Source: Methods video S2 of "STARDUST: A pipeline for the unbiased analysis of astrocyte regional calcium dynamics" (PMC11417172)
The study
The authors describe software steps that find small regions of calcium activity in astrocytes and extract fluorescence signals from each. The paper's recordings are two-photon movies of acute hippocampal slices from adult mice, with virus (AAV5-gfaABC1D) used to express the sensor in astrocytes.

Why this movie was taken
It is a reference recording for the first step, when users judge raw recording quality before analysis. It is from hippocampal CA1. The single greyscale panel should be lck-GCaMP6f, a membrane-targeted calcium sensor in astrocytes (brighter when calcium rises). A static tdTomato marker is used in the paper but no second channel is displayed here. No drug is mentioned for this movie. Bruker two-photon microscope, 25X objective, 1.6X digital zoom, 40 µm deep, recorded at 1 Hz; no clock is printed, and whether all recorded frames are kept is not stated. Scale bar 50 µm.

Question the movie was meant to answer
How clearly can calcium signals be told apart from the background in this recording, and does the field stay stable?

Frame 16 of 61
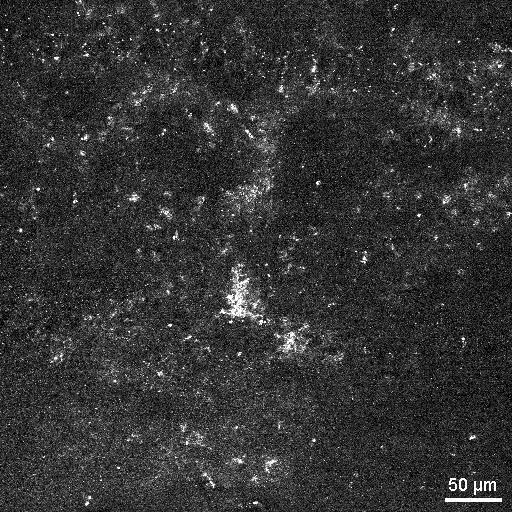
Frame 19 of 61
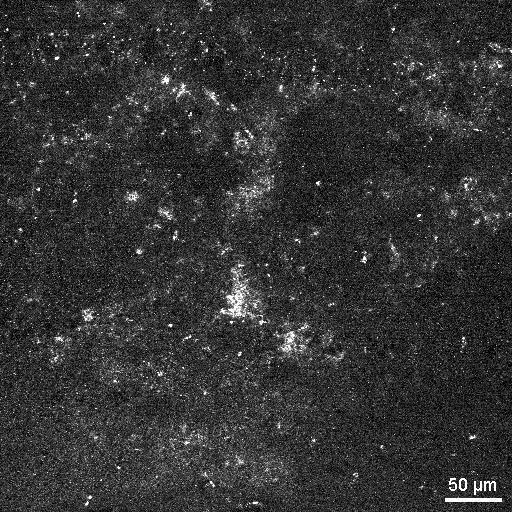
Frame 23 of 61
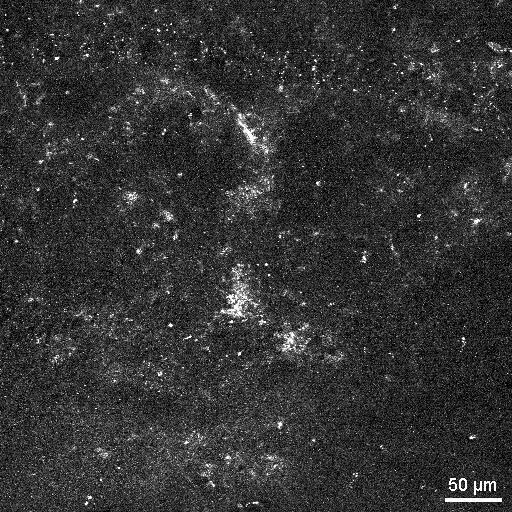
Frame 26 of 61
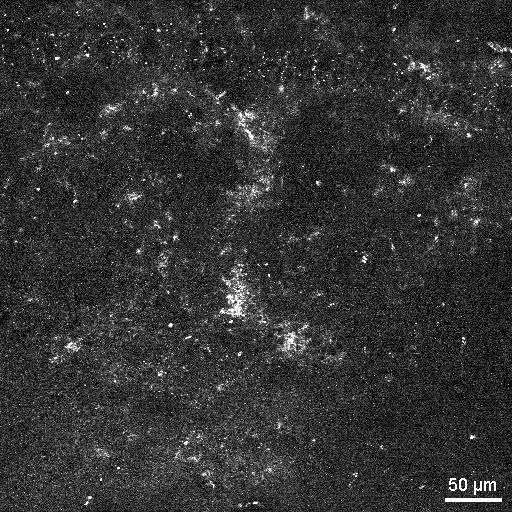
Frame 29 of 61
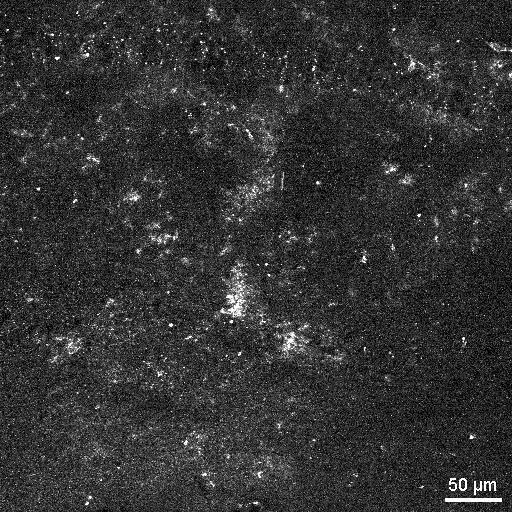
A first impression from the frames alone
One hotspot inside the 'dark' area fires about four times. Seen: compact signal appears at nearly the same place around frames 15-16, 37-38, 42-43 and 56-57. The notes treated these as separate microdomains. The shape differs each time (compact, hook, round, strands), but the starting place is similar. Inference: this is a preferred initiation site with variable spread, at irregular spacings of roughly 21, 5 and 14 frames. It may lie against a soma or capillary, which the dark hole could represent.

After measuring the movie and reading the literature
One astrocyte spot lights up four times
A patch roughly 5-10 µm across in a dim part of a hippocampal slice lit up four separate times in 61 frames, but only three of the four events began there, and repeatedly active spots like this are ordinary astrocyte behaviour.

What cannot be tested comes first: the movie shows no cell marker, vessel or nuclear stain, so the identity of the hotspot's process and of the nearby dark hole is unknown, and no mechanism can be inferred. Evidence that the site is special is moderate and depends on the test.

The first reader proposed that one small place in a dim zone of a CA1 slice fires about four times and is a preferred starting point. After correcting about 1 px of drift, a small region at x=206, y=125 stays near 69 grey levels and rises to 160-173 around frames 15, 38, 42 and 57, 14-17 SD above baseline. All 4 of 4 footprints share 69 pixels, so the reader's refutation, peaks spread beyond 10 µm without shared pixels, fails.

Only 3 of 4 events begin there, within about one pixel of each other. The second appears about 10 µm to the left by frame 35 and reaches the hotspot at frame 37. This is the 'hook' the reader saw. The third event starts before the second has fully faded, so these two are not cleanly independent. Peaks are alike within noise; spread varies.

How special is the site? It is the only place in this movie where three event starts fall within 1.5 px; random shifting of 481 onsets matches that in 2.2% of runs. That radius was chosen after the fact, and wider radii give 10-18%. A patch of its size with four events occurs by chance somewhere in 22-35% of runs. Recurrence over the whole field, measured as pixels with three or more events, is above chance in both movies, but in the denser one the four-event area is not. Neighbouring sites show no consistent timing with the hotspot.

The dark hole is real, about 12 µm wide and centred 13 µm away, but no event outlines it.

All the paper's figures were viewed. Repeated signals in fixed regions of activity are the premise of the method and are plotted as traces, counts and intervals; this site is not described. The nearest paper opened showed fixed spontaneous astrocyte hotspots with variable domain size in mouse cortex; another showed local starts that sometimes reach neighbours. What is left is one further example.

I conclude: a real, probably ordinary recurrent microdomain. This corrects the earlier notes that split it into separate domains, and narrows the claim that all four events start there. A longer raw recording with tdTomato and a vessel dye would decide the rest.

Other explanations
1. Chance overlap of separate neighbouring microdomains (about 15%). For: patch-size null, wider-radius onset tests, neighbouring sites (198,131) and (204,147) with their own time courses. Against: three onsets within about 1 px (p about 0.02, post hoc radius), 69 shared pixels.
2. A preferred initiation site seeding variable spread, a narrower form of the best explanation (about 25%). For: 3 of 4 events start there and widen in the next frame. Against: 1 of 4 starts elsewhere; one-frame sampling cannot exclude an earlier start; n=3.
3. Drift, focus change or moving object (about 1%). Against: smooth 1 px drift, abrupt rises, nearby ROIs not changing together.
4. Endfoot or perisomatic site at the hole (about 20%, untested, may overlap with the best explanation). For: a round dark hole about 12 µm wide, 13 µm away centre to centre; published hotspots are denser in somata and endfeet. Against: the hotspot centre is about 7 µm outside the hole's edge and no footprint outlines the hole.
5. Coordinated cell-wide event: not supported. Four neighbouring sites rank within circular-shift nulls (13-34 of 52 at or above) while the hotspot ranks first.

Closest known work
Nearest: PMC4632942 (Asada 2015; opened, passages plus 12,000 characters). Two-photon 1 Hz imaging; spontaneous calcium domains cluster into hotspots against domain-scattered surrogates, persist in tetrodotoxin in 14 of 19 cells, vary in size, and are denser in somata and endfeet. Same: repeated activity at a fixed subcellular place with variable size. Differs: awake mouse visual cortex, YC-Nano50, identified compartments; not hippocampal slice or lck-GCaMP6f.
PMC7170846 (Arizono 2020; opened, passages): spontaneous events begin at nodes, most stay confined, some reach neighbouring nodes. Same: local start with variable spread and neighbour involvement. Differs: events often under 1 µm², organotypic slices with STED; our patch is far larger.
PMC11417172 (source; passages and all figures): repeated signals in fixed ROAs.
PMC8216559 and PMC6726244: opened with word searches, no direct match. PMC7721441 and PMC8893713: seen in search lists only.
Left as new: only this one site's example of being both a start point (3 of 4) and a recipient (1 of 4).

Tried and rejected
Drift/focus: about 1 px, corrected. Saturation: at most 10% of ROI pixels.
Results against a special site: >=4-event patch size p=0.35 and 0.22, patch number p about 0.3; three-onset clustering p=0.15-0.18 at 2.5 px and 0.10-0.17 at 4 px, against 0.022 at 1.5 px; dark area outside the hotspot has as many >=4-event positions (0.24%) as the whole field (0.17%), so the area is not unusually quiet.
Other movie: >=4-event pixels not above null (p=0.98) and largest patch smaller than null (p=1.0), although >=3-event pixels and patch number are above it; three-onset clustering p about 0.02 at 1.5 and 2.5 px but 0.5-0.6 at 4 px.
General onset clustering within 5 px: S2 0.29 against 0.21 (0.16-0.27); S1 0.41 against 0.36 (0.31-0.40): modest excess.
Coordination with neighbours: within nulls, while the same test finds the hotspot. Satellite at (204,147) rises strongly only with event 2, so no coupling claimed.
The automatic 3-D detector merges event 2 with the event starting at frame 34 on the left, agreeing that event 2 does not start at the hotspot. Equal peaks as an all-or-none property: dropped; noise is too large.

